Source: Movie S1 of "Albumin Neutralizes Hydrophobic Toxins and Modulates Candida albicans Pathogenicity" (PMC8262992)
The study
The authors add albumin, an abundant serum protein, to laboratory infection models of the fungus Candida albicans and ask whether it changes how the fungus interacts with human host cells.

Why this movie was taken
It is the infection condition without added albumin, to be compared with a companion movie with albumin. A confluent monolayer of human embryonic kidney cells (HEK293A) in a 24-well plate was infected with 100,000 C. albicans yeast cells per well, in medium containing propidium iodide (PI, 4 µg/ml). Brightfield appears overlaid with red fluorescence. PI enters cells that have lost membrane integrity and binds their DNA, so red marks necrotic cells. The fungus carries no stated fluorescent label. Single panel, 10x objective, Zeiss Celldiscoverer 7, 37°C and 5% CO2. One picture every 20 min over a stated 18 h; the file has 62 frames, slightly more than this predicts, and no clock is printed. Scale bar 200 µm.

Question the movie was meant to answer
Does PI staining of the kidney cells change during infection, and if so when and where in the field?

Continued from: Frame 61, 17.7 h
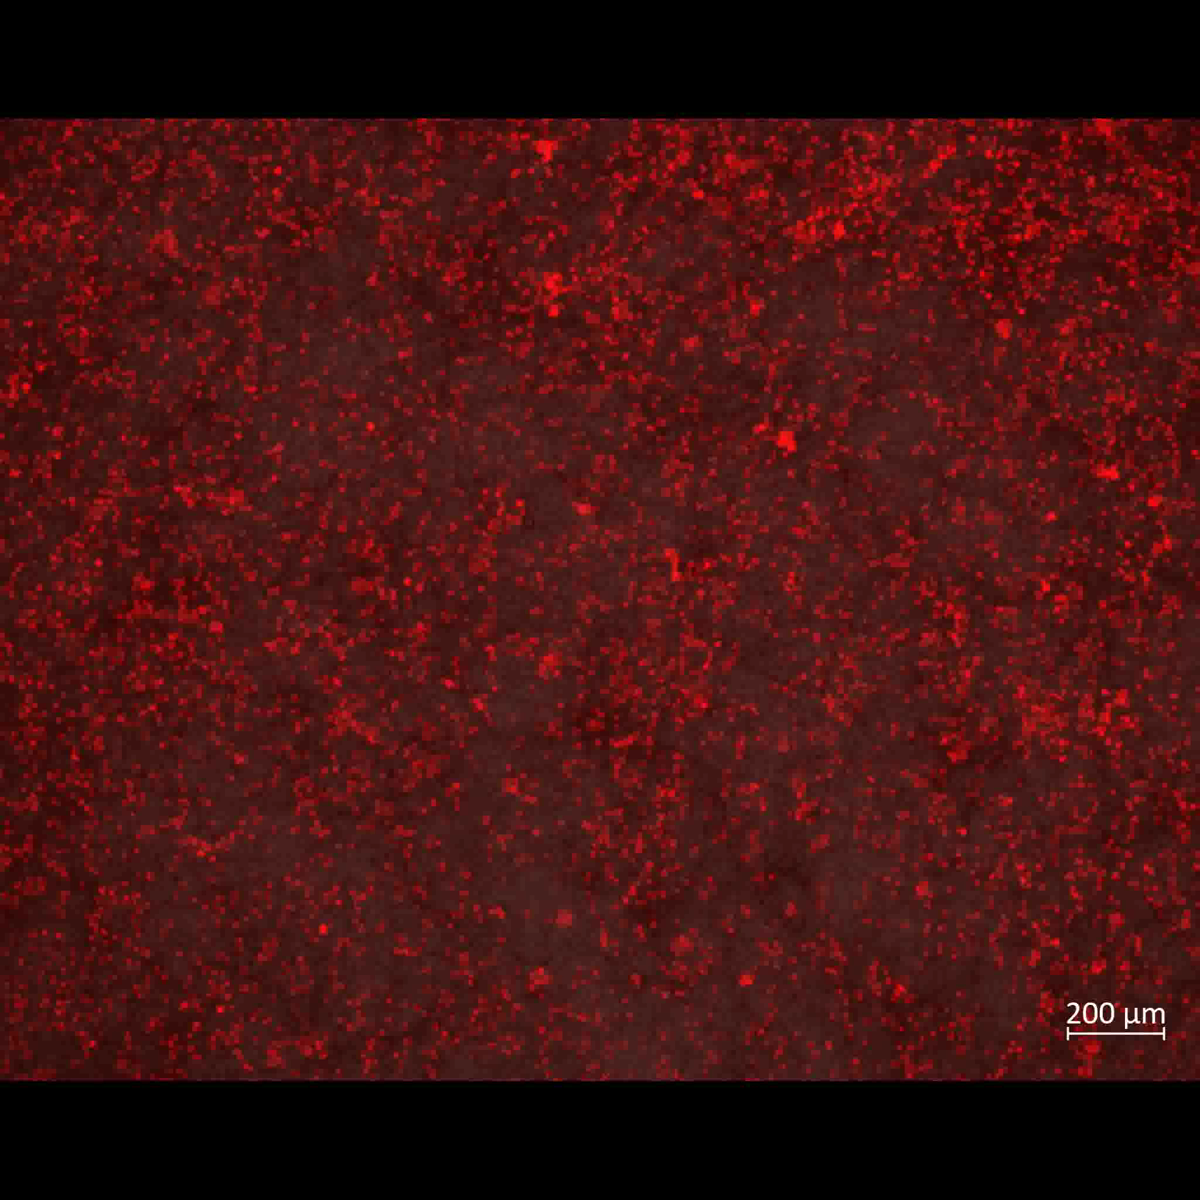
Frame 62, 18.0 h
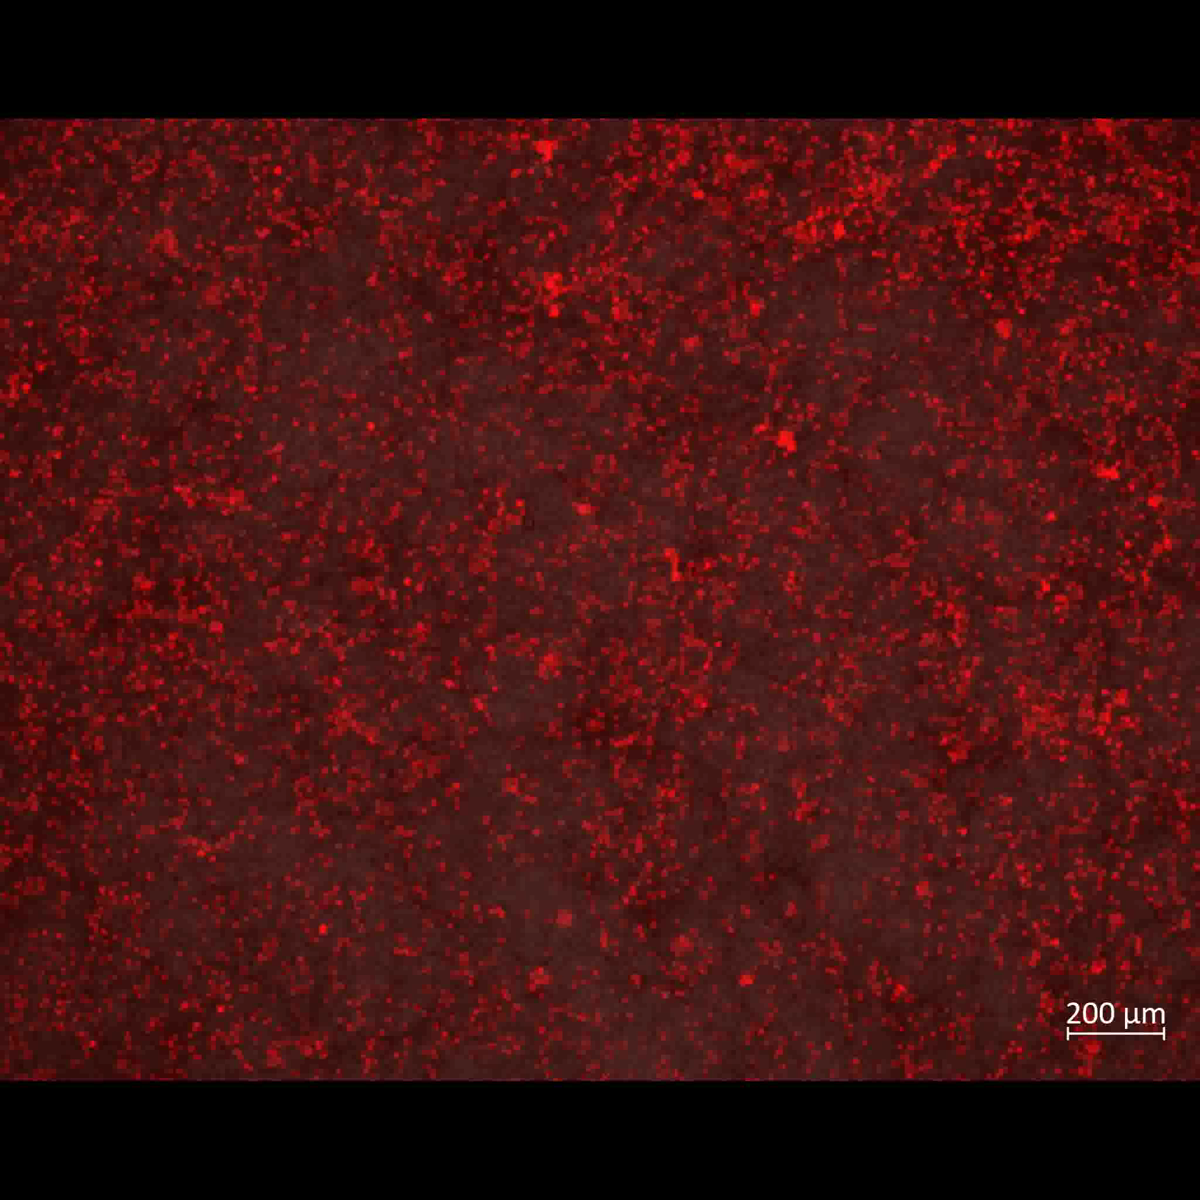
The kidney sheet did not visibly change in this last step. In the left-hand tissue, individual dead nuclei, short rows and clusters keep the same places and nearly the same brightness. No convincing new group of cells takes up PI, and the large dying clumps neither grow nor detach.

This does not show that killing has stopped. The average rate between the crisp images at 14.2 and 17.7 h would add only about 80-100 PI-positive cells in 20 min, roughly 3% of those already present and within my counting error. The step after each earlier refresh of the video showed almost no gain either, although cells went on dying, so this stillness says little about the current rate. At most it argues against a sudden collapse of the whole sheet.

The sheet therefore ends widely but unevenly damaged, with the upper right and left worst affected and patches near the centre still relatively spared. Hyphal contact with toxin release remains the probable main cause, but the movie resolves neither.

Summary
Kidney epithelial cells keep PI out while their membranes are intact; once a membrane fails and is not repaired, PI binds the cell's DNA. At 0 h, only about ten cells in the nearly continuous sheet are positive. Between 2.4 and 3.5 h, scattered single cells become leaky, reaching about 75. By 5.9 h, 230-250 have, often in pairs and short rows. These neighbourhoods thicken to 450-500 dead cells at 7.1 h, 1,450-1,600 at 10.6 h and 2,000-2,300 at 14.2 h, as dark texture spreads around them. By 17.7-18.0 h, PI-positive cells also fill much of the tissue between, perhaps 3,000-3,500, or 30-35% of an estimated 10,000 cells. Most dead cells stay in place and no large hole opens.

From other work, *C. albicans* forms hyphae that invade epithelial cells and release candidalysin into the invasion pocket, where it permeabilises the host membrane (PMC8755444). Dispersed hyphae spreading from many sites would probably produce this pattern, with late nutrient or acid stress perhaps adding to it, but the movie resolves neither filaments nor toxin.

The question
Yes, PI staining of the kidney cells increases strongly. The movie answers clearly that it changes, and partly when and where. Staining is near baseline at 0 h, begins rising by about 2.4-3.2 h, and is widespread at 18.0 h. It rises fastest from about 8 to 10.6 h, more slowly to 14.2 h, then faster again, with no lasting plateau. It starts at scattered sites (5.9 h), thickens locally (10.3 and 14.2 h), then fills most of the field (18.0 h), densest at the upper right and left, without a single front. Rates are uncertain because compression periodically hides dim nuclei and crowded nuclei merge.

In the companion movie with albumin, the same counting gives only about 20-25 positive cells at 3.5 h and 850-950 at 18 h, roughly a quarter to a third as many, although dark, probably fungal, masses spread widely there too. This fits albumin protecting the cells without abolishing fungal growth. It is one field per condition, and neither is an uninfected well, so these movies cannot show that the fungus caused every death or how albumin acts.

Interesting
1. Some patches near the centre and lower centre stay relatively spared, although dark texture crosses areas with few dead cells by 14.2 h. Host cells may withstand fungal cover through membrane repair (PMC8755444), or hyphae may cross them without breaching the membrane, as seen in HeLa and Caco-2 cells (PMC9246882). I am confident in the unevenness, less in the cause. Labelled hyphae, a calcium reporter and repair inhibitors would test this.

2. Cells begin dying by about 3 h, at few sites relative to the estimated 2,500 yeast. Bulk assays usually detect damage after 6-24 h, but invasion can begin within one or two hours of attachment, and imaging of single HeLa cells recorded host death within 7 h (PMC9246882). A few fast-germinating fungi or fragile host cells could therefore explain this. My confidence is low; compare uninfected wells, candidalysin-deficient mutants and yeast-locked strains at higher magnification.

3. PI-positive bodies about 30-40 µm wide appear within an hour or so and then mostly stay put. They could be neighbouring cells failing together, extruded clumps or settled debris. I am sure they exist, unsure of their origin. Confocal stacks with host membrane and fungal labels would distinguish these.

